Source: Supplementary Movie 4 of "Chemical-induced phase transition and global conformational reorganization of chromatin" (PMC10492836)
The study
The authors use super-resolution imaging, genomics and cell-free assays to ask how small chemicals, including the anticancer drug adriamycin (doxorubicin), affect the physical state of chromatin, and which chromatin components are involved.

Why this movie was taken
It belongs to the cell-free part of the study. There are no cells and no added chromatin: adriamycin is mixed with the linker histone H1 fused to the fluorescent protein CFP and filmed over time. After an opening text card, three panels are shown side by side: a greyscale panel on the left (probably bright field), adriamycin in red (the drug's own fluorescence) in the middle, and H1-CFP in green on the right. Each panel has a small white box and a larger one, which appears to be an enlargement of it; the paper does not explain the boxes. The methods give one frame every 8.7 s for in vitro droplet imaging (Zeiss LSM 980 Airyscan2), which probably applies here; total duration and scale are not stated for this movie.

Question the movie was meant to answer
When adriamycin and H1-CFP are mixed, does the distribution of either one change over time, and if so, how, and how do the two signals relate in space?

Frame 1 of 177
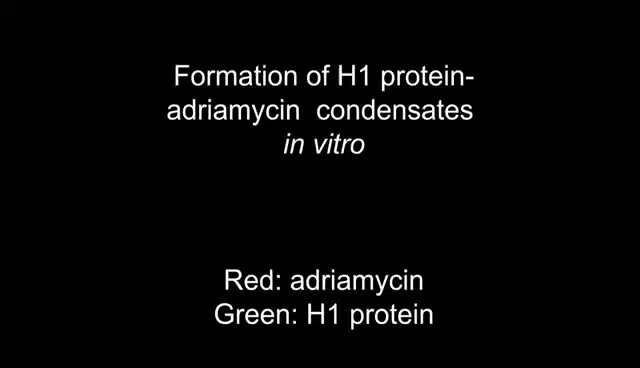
Two molecules make up this system: linker histone H1, fused to CFP so it can be followed, and adriamycin, an anthracycline that fluoresces by itself. In the nucleus, H1 binds the nucleosome near the DNA entry and exit sites through its globular domain, while its long, lysine-rich, disordered C-terminal tail neutralises linker DNA and helps compact chromatin. H1 exchanges on and off chromatin within seconds to minutes, and in other cell-free work its tail forms liquid-like condensates with DNA or other polyanions. Adriamycin is best known for intercalating into DNA, poisoning topoisomerase II and evicting histones.

With no chromatin added, the experiment asks whether the drug can act on H1 directly. That is not obvious, because both carry positive charge near neutral pH. Any association would probably need to overcome that repulsion through contacts such as stacking of the drug's flat aromatic rings, hydrophobic interactions or drug self-association, perhaps aided by buffer ions or crowding. Shared assemblies should concentrate both signals in the same places; drug aggregates alone would leave H1-CFP dispersed.

The mixture's state is still unknown: this frame is a title card, and its mention of condensates is the authors' conclusion, not yet evidence.

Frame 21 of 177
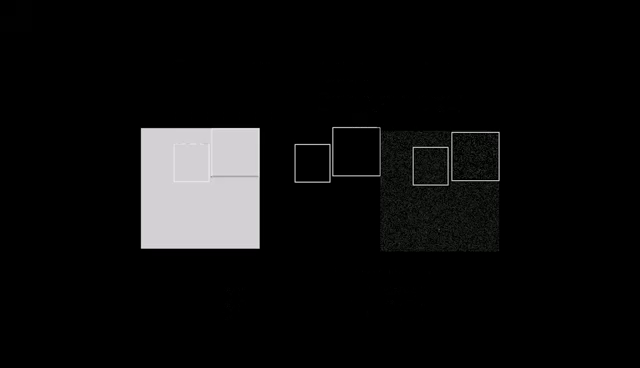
The mixture starts without any resolvable H1-CFP or adriamycin assembly, as expected if both are still dispersed in a single phase. The H1-CFP panel holds only faint, even grain, which could be dilute, diffusing protein or merely detector noise, and the lone speck in it has no counterpart in the other panels. Adriamycin gives no visible signal. That does not show the drug is absent: dissolved drug may be too dilute for this display range, and anthracycline stacking is known to quench its fluorescence.

The transmitted-light field adds little evidence, because it is completely flat, without the grain or shading a camera normally records, so it may be overexposed or blank. The H1-CFP panel is therefore the better baseline, and it shows no obvious pre-existing aggregates. Clusters below the resolution limit could still be present, and droplets forming higher in the solution may not yet have settled into view. Whether H1 and drug later appear together, or one first, will help separate co-assembly from recruitment.

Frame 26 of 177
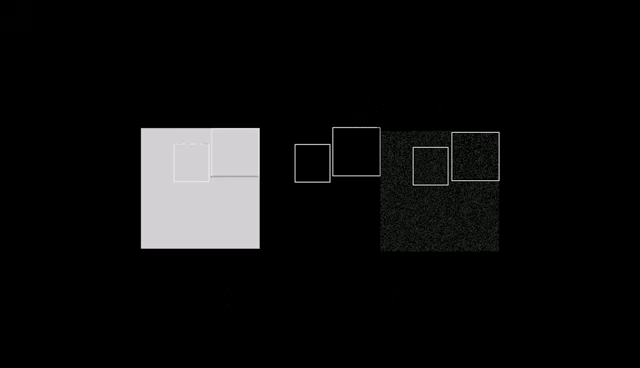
H1-CFP and adriamycin still show no resolvable assembly: adriamycin remains below the display range, and the H1-CFP grain changes from image to image without building up anywhere. The lone H1-CFP speck noted earlier has gone and nothing replaces it, so it was either noise or a particle that drifted out of focus, not a nucleus that went on growing. The transmitted-light field stays perfectly flat and so cannot report small bodies.

The panels change only every second or third movie frame, so this interval holds three images, about 17 s if images are 8.7 s apart. Small molecules and proteins meet by diffusion far faster than that, so slow encounter alone is unlikely to explain the delay. The mixture may be below the threshold for demixing, or in a lag before nuclei large enough to grow appear. Assemblies may also be forming out of the imaged plane, or the drug may not yet have reached this field; these frames cannot separate those possibilities.

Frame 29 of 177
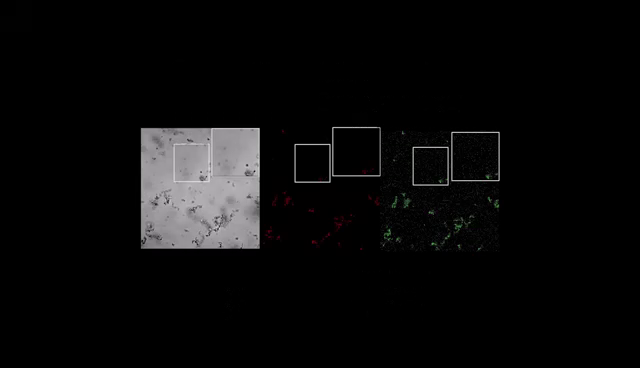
H1-CFP and adriamycin are now concentrated in the same assemblies: clusters and branched chains of small beads that scatter light and carry both signals in closely matching patterns. With no chromatin added, this suggests that H1 and the drug co-assemble, though CFP and adriamycin cross-talk would need single-component controls. The even H1-CFP background falls to about a quarter, as expected if dispersed H1 had been drawn into the clusters, but the transmitted-light level changes at the same moment, so a change of exposure or display scaling is equally possible.

The chains look like particles that stuck on contact without rounding up. In other work, H1 mixed with short single-stranded DNA also forms clusters of near-spherical particles that touch without fusing, although part of their material stays mobile (PMC8371396). Stacking or hydrophobic contacts could help overcome the charge repulsion here.

Only one image step, about 9 s if images are 8.7 s apart, separates an empty field from large networks. So sudden an onset, with blurred clusters already at other depths, suggests that they assembled elsewhere and drifted or settled in, perhaps after drug addition, or that time was cut between these images. The empty images may therefore precede effective mixing rather than show a nucleation lag. These frames cannot tell whether drug or H1 assembled first.

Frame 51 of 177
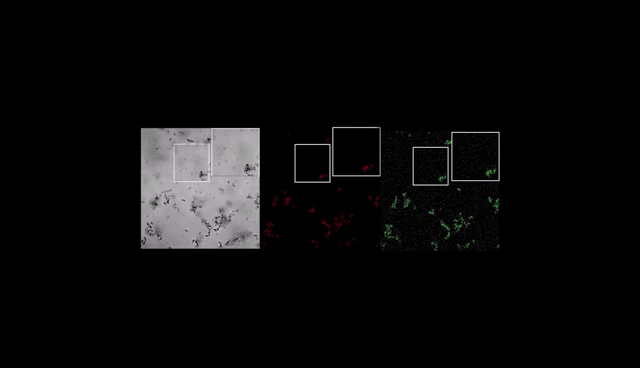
The H1–adriamycin assemblies are accumulating as branched networks, mostly by gaining ready-made clusters rather than by smooth growth of individual bodies. Over about 80 s, if images are 8.7 s apart, the area carrying adriamycin grows by nearly half and that carrying H1-CFP by about a quarter, whereas the clusters that were sharp at the start do not get brighter. Blurred clusters keep drifting past at other depths, and a large elongated one arrives late, still partly out of focus. In the central network, an arm that was blurred sharpens into a beaded chain and gains both signals, as expected if it sank into the imaged plane.

The settled clusters hold their place and ragged outline. Surface tension has not visibly rounded them, which favours gel-like or slowly fusing material, although adhesion to the glass could also pin them.

The boxed cluster is an exception: both signals are present from the start, but adriamycin rises about fourfold while H1-CFP rises by only about a third. Later drug loading of H1-rich material could do this, yet the cluster also comes into better focus and the two channels may focus at slightly different depths, so the difference does not prove sequential uptake.

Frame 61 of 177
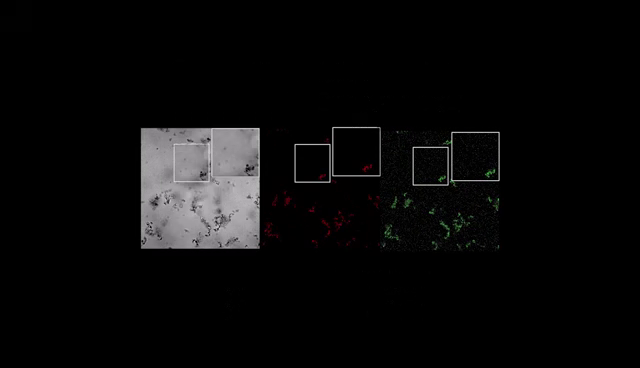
A small H1–adriamycin cluster drifts toward the lower corner of the boxed region and lodges there, so the network is still capturing ready-made pieces. It already carries both signals while it floats below the box, moves upward by about a twelfth of the panel's width in some 26 s if images are 8.7 s apart, and then stops beside the corner as a short beaded chain. The signals lost below the box and those gained at its corner are therefore one travelling body. Drug and H1 moving together through solution is good evidence for a stable, preformed co-assembly.

The boxed cluster darkens in transmitted light while H1-CFP stays flat and adriamycin rises only slightly, so most of the darkness is probably material hanging at another depth, not growth. Similarly, the blurred bulk I noted over the elongated late arrival has drifted off, leaving a thin chain; much of that apparent large arrival was only passing.

The established chains keep their positions and ragged outlines for the whole interval, about 35 s, which still favours gel-like or slowly fusing material, or pinning to the glass.

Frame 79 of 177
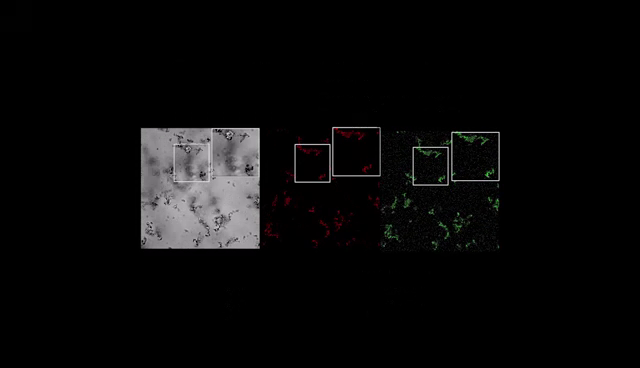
A large H1–adriamycin network sinks onto the imaged plane in the boxed region, so accretion is episodic rather than steadily slow. Transmitted light shows it first as a blur with a bright spot. Adriamycin and H1-CFP then appear together, in a few separate patches along the upper edge and in a second cluster just outside the box, and the patches extend and join into a ragged chain within about 35 s, if images are 8.7 s apart. This order fits a preformed, uneven network touching down part by part, more than growth from new nuclei.

Below the chain, a dark strand stays blurred and lacks detectable fluorescence, probably because it still hangs at another depth. The assemblies therefore seem to form three-dimensional networks, of which fluorescence reports only a thin slice. The bright spot sharpens into a bright-centred round feature that is dark in both fluorescence channels at first, then lies within the fluorescent chain. It could be a beaded loop or a droplet; alone it does not show liquid rounding.

The older networks hold their places and outlines, still consistent with arrested fusion or pinning.

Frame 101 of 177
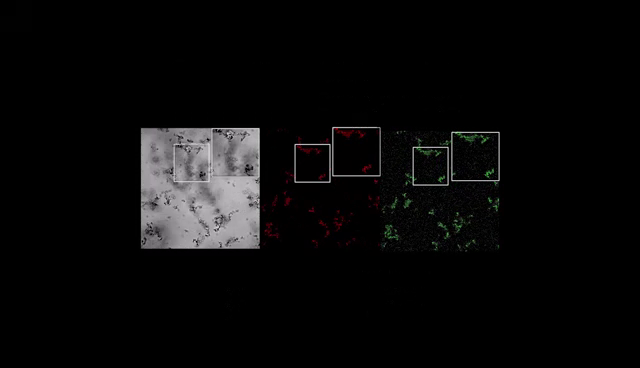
The H1–adriamycin assemblies have reached a near-static state in the imaged plane. For nearly 80 s, if images are 8.7 s apart, the settled networks keep their positions, branches and matching adriamycin and H1-CFP patterns, with no clear fusion or large new arrival. A small addition does occur: a faint bent chain carrying both signals appears at the left margin. Co-assembled material probably remains in suspension, because blurred shadows still drift over the central and lower-left networks in transmitted light.

The blurred strand below the upper chain behaves differently: it stays put while those shadows come and go, so it is probably tethered to the settled network or caught on it, supporting a three-dimensional mesh. The bright-centred feature in the upper chain becomes less distinct instead of growing as a sphere, which favours a loop of beads or a focus effect over a coalescing droplet.

Within the settled clusters, adriamycin stays level and H1-CFP varies by only a few percent from image to image, so neither component shows a clear net loss. Arrested, gel-like material and pinning to the glass remain indistinguishable without photobleaching recovery.

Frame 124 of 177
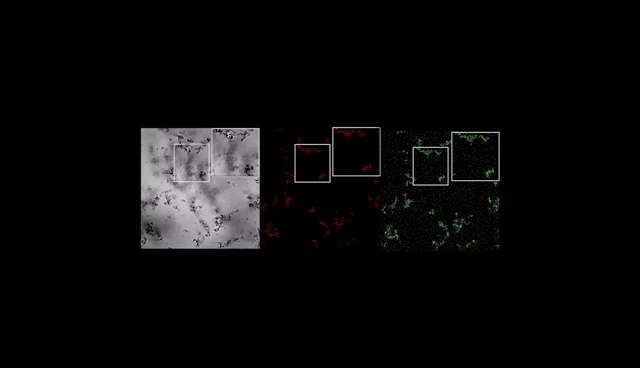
The H1–adriamycin network stays arrested, with small additions at its edge. For nearly 80 s, if images are 8.7 s apart, the established chains keep their branches and ragged outlines, and neighbouring beads do not visibly merge into spheres.

At the left margin, a blurred part of the mid-height cluster sharpens in transmitted light, and the faint bent chain already there becomes clear in adriamycin and H1-CFP together, reaching the edge. Higher on that side, faint specks of both signals emerge where blurred clusters were hanging. Preformed material probably sank into the imaged plane, although local flexing of the network could also bring it into focus; the bent chain dims slightly again by the end, which flexing would explain better than growth.

The blurred strands below the upper chain and across the centre remain in place as broader shadows pass, consistent with a mesh held above the plane. Slow fusion and pinning to the glass remain unresolved.

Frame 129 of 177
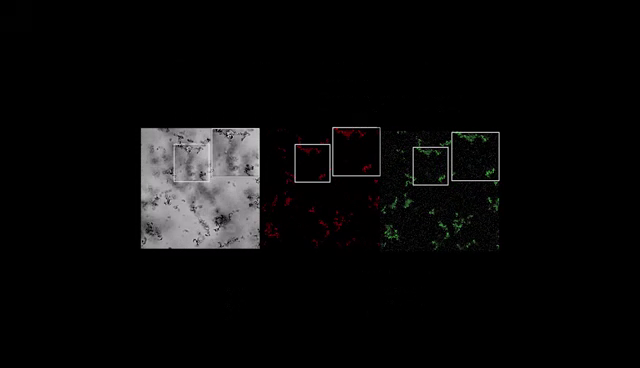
Suspended H1–adriamycin material is still reaching the settled networks. Over about 17 s, if images are 8.7 s apart, the branched cluster right of centre darkens step by step in transmitted light, and its bright-centred beads become masked by a compact shadow. Neither adriamycin nor H1-CFP rises there, and the pattern of both is unchanged. A preformed clump has therefore probably moved over the cluster, just outside the thin fluorescence slice, rather than the cluster itself having taken up more drug and protein.

The shadow is smaller and darker than most that drifted past earlier, so the clump may be close to the settled network and about to stick, as the large boxed network seemed to do when it touched down. If so, both signals should appear there together; if it is only passing, the darkness should clear. The bent chain at the left margin dims, more clearly in adriamycin than in H1-CFP, so that loose edge is probably still shifting in depth. Elsewhere the chains keep their outlines, with no visible fusion.

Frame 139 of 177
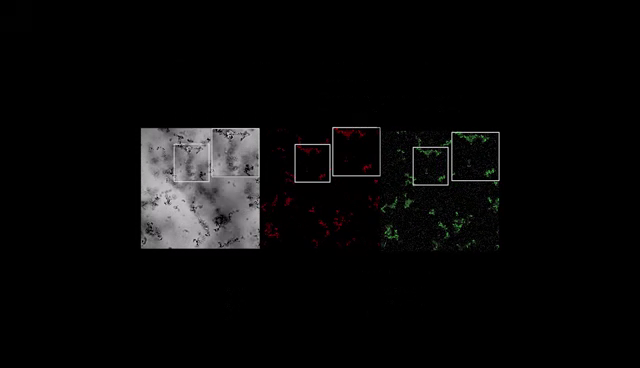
The strand hanging below the upper chain is beginning to reach the imaged plane, and it carries both components. Over about 35 s, if images are 8.7 s apart, its blur becomes more beaded in transmitted light, and in the last image faint specks of adriamycin and H1-CFP appear at matching places midway along it. This supports the earlier guess that the strand lacked fluorescence because of its depth, not its composition. It is probably sagging or settling while held by the network; new nucleation there is less likely, since the strand was already visible. The short bent chain at the left margin regains brightness in both signals, consistent with a loose edge moving in and out of the slice.

The clump over the branched cluster right of centre has neither cleared nor gained fluorescence, so it is probably caught just outside the slice, while a broader shadow spreads around it. The settled chains keep their ragged shapes, with no visible fusion.

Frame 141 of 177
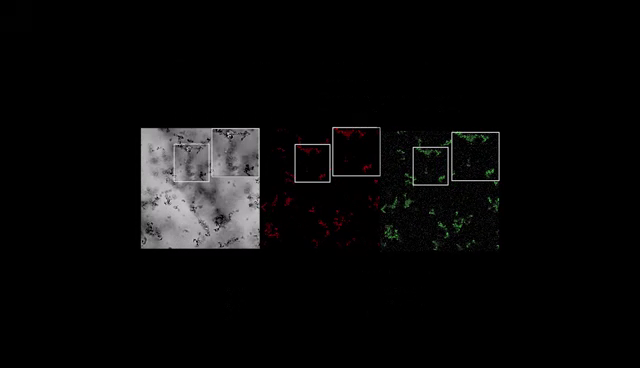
The settled H1–adriamycin network does not visibly change between these two images (about 9 s, if images are 8.7 s apart), while suspended material keeps moving above it. The broad shadow around the branched cluster right of centre thins and the background there brightens in transmitted light, yet the adriamycin and H1-CFP patterns beneath it stay the same. That shadow was therefore passing material, not growth.

The compact clump over the same cluster persists as the broad shadow recedes, although beads show through it a little more clearly. This favours a clump caught on the network over one drifting with the surrounding suspension, but it still lacks added fluorescence to prove it has joined the imaged layer.

The faint specks midway along the hanging strand recur at the same place in both signals, which makes detector noise unlikely and supports the strand being made of both drug and H1.

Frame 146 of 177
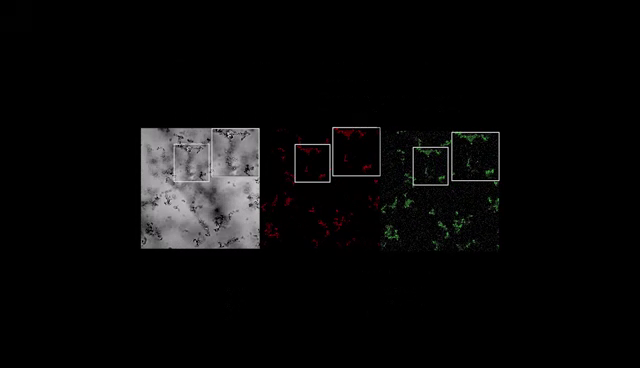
The hanging H1–adriamycin strand is now entering the imaged layer as a connected piece. Midway along it, the matching specks lengthen into a short bent chain in both signals within a single image step, about 9 s if images are 8.7 s apart, and the chain is still there in the next image. Transmitted light shows the same stretch sharpening into beads while the part nearer the upper network stays blurred. This strengthens the case that depth, not composition, hid the strand: a preformed, uneven mesh is probably sagging into the plane part by part. Growth on the existing strand cannot be excluded, but so abrupt an appearance fits movement better.

The mesh also shifts at the left, where the upper specks become more distinct in adriamycin and slightly so in H1-CFP, suggesting small movements in depth.

Over the branched cluster right of centre, the shadow now concentrates at its upper edge and beads show more clearly. The clump was therefore less firmly caught than I suggested. Most settled chains remain unrounded.

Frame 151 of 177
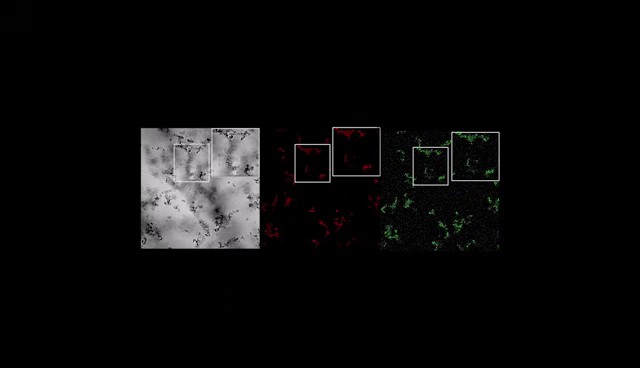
The hanging H1–adriamycin strand keeps moving into the imaged layer. Over about 17 s, if images are 8.7 s apart, its short bent chain brightens by roughly half again in adriamycin and holds level in H1-CFP, while a speck across from it becomes clearer and fainter pieces show below, giving a wider, bracket-like outline. The strand keeps its place in transmitted light. Because new pieces join without the first chain fading, the mesh is probably sagging further into the slice, carrying more of its beads into view; continued addition of drug to the strand would look similar and cannot be excluded.

The settled chains keep their positions and outlines. Suspended parts may thus flex while parts resting on the glass are held, though flexing says nothing about whether beads can fuse.

Broad shadows clear from the lower left without altering the fluorescence there, and the compact clump beside the branched cluster remains outside the slice.

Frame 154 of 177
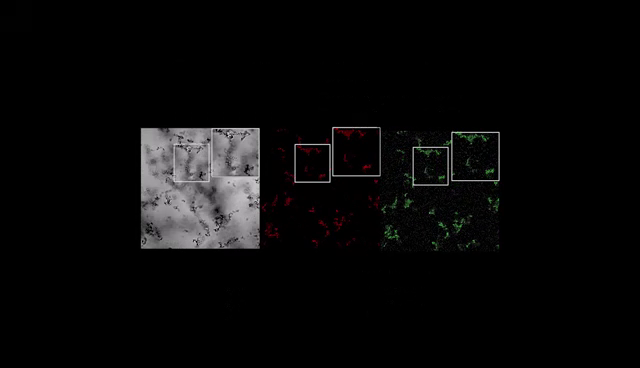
The H1–adriamycin network, including the hanging strand, does not visibly change over this single image step (about 9 s, if images are 8.7 s apart). In the strand, the bent chain keeps its brightness and shape in both signals, and the speck across from it is only slightly weaker in adriamycin. The part of the mesh that entered the slice is therefore staying there for the moment, and drug and H1 remain together in it. At this brightness, small mismatches between the signals are close to noise and do not show that the two separate.

Broad shadows return over the lower left and darken around the boxed cluster, yet both fluorescence patterns there hold, so suspended material is probably still passing overhead. The compact clump by the branched cluster stays outside the slice, and the settled chains neither fuse nor round up.

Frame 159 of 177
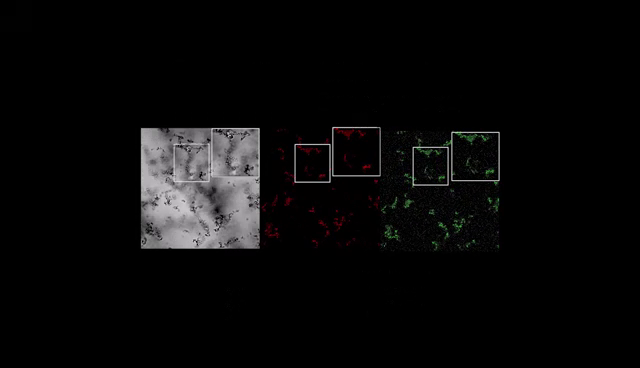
The central part of the suspended H1–adriamycin mesh may now be touching the imaged layer. A faint speck builds up in adriamycin over about 17 s, if images are 8.7 s apart, and is present in both signals by the end, just below the boxed region, inside the blurred strand that crosses the centre, where transmitted light also becomes darker and more beaded. The match between signals makes noise less likely. Preformed material sinking in fits better than nucleation, because the strand was already hanging there.

In the boxed strand, the upper chain holds its brightness while a fainter diagonal piece develops below it in both signals, running toward the strand's lower end. More of the strand is therefore entering the slice in sequence along its length, as expected if it sags or settles unevenly.

Shadows clear from the lower left without changing the fluorescence there, and the settled chains stay ragged and unfused.

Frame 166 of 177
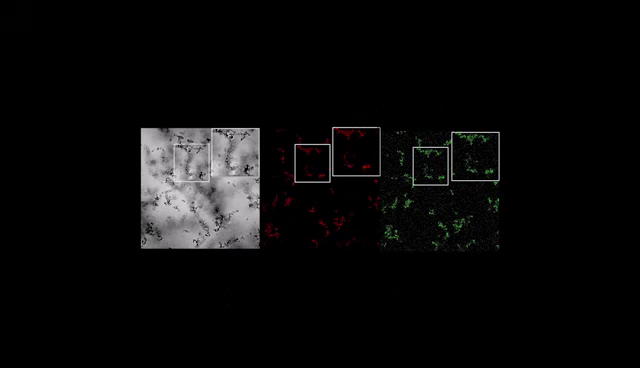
The hanging H1–adriamycin strand is coming into the imaged layer further along its length. Over about 26 s, if images are 8.7 s apart, the strand's lower end, close to the settled cluster in the boxed region, roughly doubles in adriamycin and gains more than half in H1-CFP, so that the drug now traces a longer curved chain; the middle stretch stays fainter in both. Because both components appear together along a strand already visible in transmitted light, stepwise settling still fits better than new growth. If the lower end touches the settled cluster, it could bridge the two networks, but no join is clear yet.

The central speck below the boxed region persists in both signals and lengthens slightly, strengthening the case that this part of the mesh has reached the slice. The upper-left chain also becomes longer and more continuous, while the bent chain at the left margin loses about half its adriamycin, so loose parts move out of the slice as well as in.

The broad central shadow thins without changing the fluorescence of the branched cluster beneath it, and the older chains stay ragged and unfused.

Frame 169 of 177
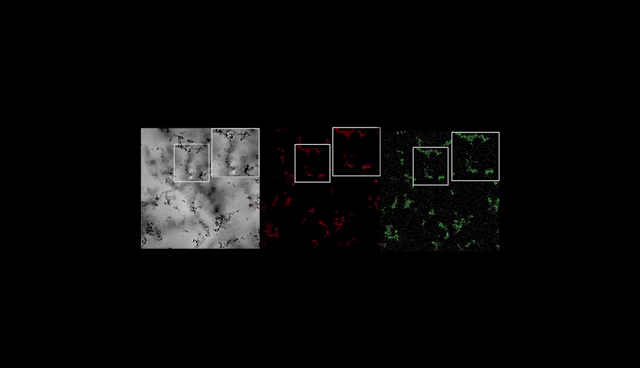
Most of the H1–adriamycin network is unchanged over this single image step (about 9 s, if images are 8.7 s apart), but one small piece arrives. Between the long arm of the central network and the lower-left cluster, a short streak appears in both adriamycin and H1-CFP where neither was detectable before. A preformed fragment drifting or sinking into the slice would explain so sudden an appearance better than growth.

In the boxed strand, the lower end is slightly brighter in both signals, while the adriamycin chain above it is a little more broken. Transmitted light shows the same beaded hook in place, so the strand has probably tilted slightly without losing drug. A gap still separates its lower end from the neighbouring settled cluster, giving no evidence that the strand bridges the two networks.

The upper-left chain looks more interrupted in H1-CFP, with little change in adriamycin, so the lengthening I described last time was at least partly a temporary focus effect. The central speck below the boxed region persists in both signals, supporting continued contact with the slice.

Broad shadows redistribute overhead without matching fluorescence changes, and the settled chains remain ragged and unfused.

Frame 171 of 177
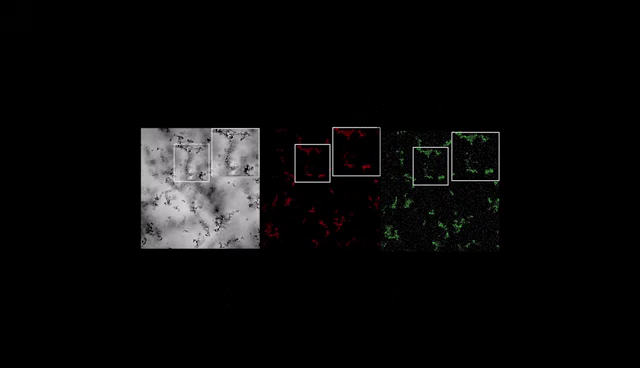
The settled H1–adriamycin network does not visibly change over this single image step (about 9 s, if images are 8.7 s apart); only a loosely held part at the upper left still shifts relative to the slice. There, adriamycin drops by nearly half to a few faint specks, while H1-CFP keeps a short chain at the matching place. In the previous interval the imbalance ran the other way, with H1-CFP fading more than the drug. This reversal argues against steady loss of either component, and fits weak signals near the noise floor from beads at the edge of focus, perhaps with slightly different focal depths for the two channels.

The boxed strand keeps its beaded hook in transmitted light and its lower piece in both signals, still separated from the neighbouring cluster. The newly arrived streak near the central network's long arm and the speck below the box also persist in both signals, so neither was a passing flicker. Broad shadows thin over parts of the field without any matching fluorescence change, so suspended material is probably still moving overhead. The settled chains remain ragged and unfused.

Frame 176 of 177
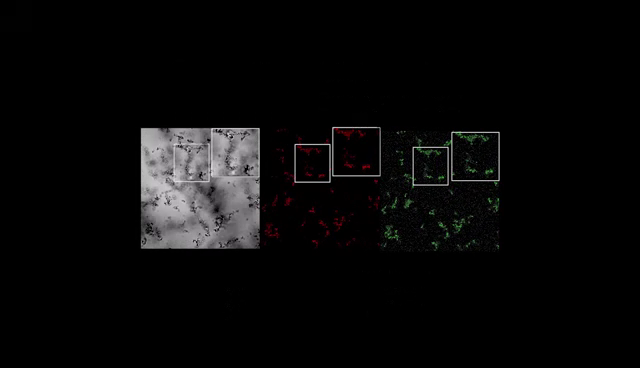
The settled H1–adriamycin network ends the movie essentially arrested: over about 17 s, if images are 8.7 s apart, its older chains keep their ragged outlines and matching signals without rounding or fusing. Suspended material is still moving, because broad shadows darken over the lower right and beside the central strand with no matching gain in adriamycin or H1-CFP.

The boxed strand is still coming into the slice: its lower end brightens in both signals, and the chain above it spreads into more pieces without losing brightness, while the beaded hook persists in transmitted light. The central speck below the box and the recently arrived streak hold in both signals, which supports lasting contact with the imaged layer.

Across the movie, drug and H1 end up in the same assemblies without added chromatin, consistent with direct co-assembly. The arrested shapes suggest gel-like or slowly fusing material rather than freely coalescing liquid, but adhesion to the glass, signal cross-talk and internal H1 mobility remain untested here.

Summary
Linker histone H1-CFP and adriamycin, mixed without added chromatin, go from no resolvable assembly to branched chains of beads carrying both signals. The panels change only every 2.5 movie frames on average; times assume 8.7 s per image. The field is empty at frames 21-26, and one image later (frame 29, about 9 s) large clusters are present. So abrupt an onset suggests drug addition, mixing, assemblies formed elsewhere, or a cut; the flat transmitted-light panel before it may also be blank or overexposed. The network then grows mainly by capturing preformed clusters: one carrying both signals drifts to the boxed region's corner and lodges there (frames 46-61), and a large network touches down in the box between frames 61 and 79 (about 1 min). From frame 79 to 176 (5.7 min), the settled chains keep their branches without visibly fusing or rounding, while suspended material drifts overhead. A blurred strand below the upper boxed chain gains matching drug and H1 specks by frame 139 and a stronger lower end from frames 161-164, which keeps brightening to frame 176, probably by sagging into the thin fluorescence slice.

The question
Yes: both distributions change, from no resolvable structure (frames 21-26) to shared clusters (frame 29 onward), and the drug-positive area grows by about 70% by the end. Adriamycin and H1-CFP match closely in space: their pixel correlation is about 0.76 at first and 0.82-0.87 later, against 0.09 when one pattern is displaced. Frames 61, 139 and 176 show the match in both settled and newly arriving material. Small mismatches in faint material, as at the upper left at frame 171, lie near the noise. The movie answers the distribution question clearly, but the mechanism only partly. It shows no order of assembly, because both signals are already together when first seen. Without single-component controls, it cannot exclude spectral cross-talk or assembly by one component alone. It also does not establish that the assemblies are liquid.

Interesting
First, the beads stay in ragged chains for over eight minutes, yet this need not mean that their contents are frozen. In the paper's companion bleaching movie of H1–adriamycin assemblies, a bleached patch regains about half of its lost adriamycin signal in roughly 4 min and most of it by the end (about 9.5 min), while the network's outline stays put. H1 clusters with single-stranded DNA behave comparably: adhering particles that do not fuse but are partly mobile (PMC8371396). A mobile drug in a slowly relaxing H1 scaffold would fit; I am moderately confident, since adhesion to glass could also hold the shapes. Bleaching H1-CFP, passivated glass and tweezer-driven fusion would test it.

Second, the assemblies gain whole clusters more than individual bodies grow, resembling colloidal aggregation: clusters sharp at the start do not get brighter. I am fairly confident about later additions, but not about initial nucleation, which was not seen. Fast volumetric imaging from the moment of mixing, at several drug and H1 concentrations, would test it.

Third, two positively charged components co-assemble. Drug stacking, H1's disordered tail, the CFP tag or trace nucleic acid in the H1 preparation could be responsible; the movie cannot choose. Drug alone, H1 alone, CFP alone, untagged or tail-deleted H1, nuclease treatment and salt titration would separate these.

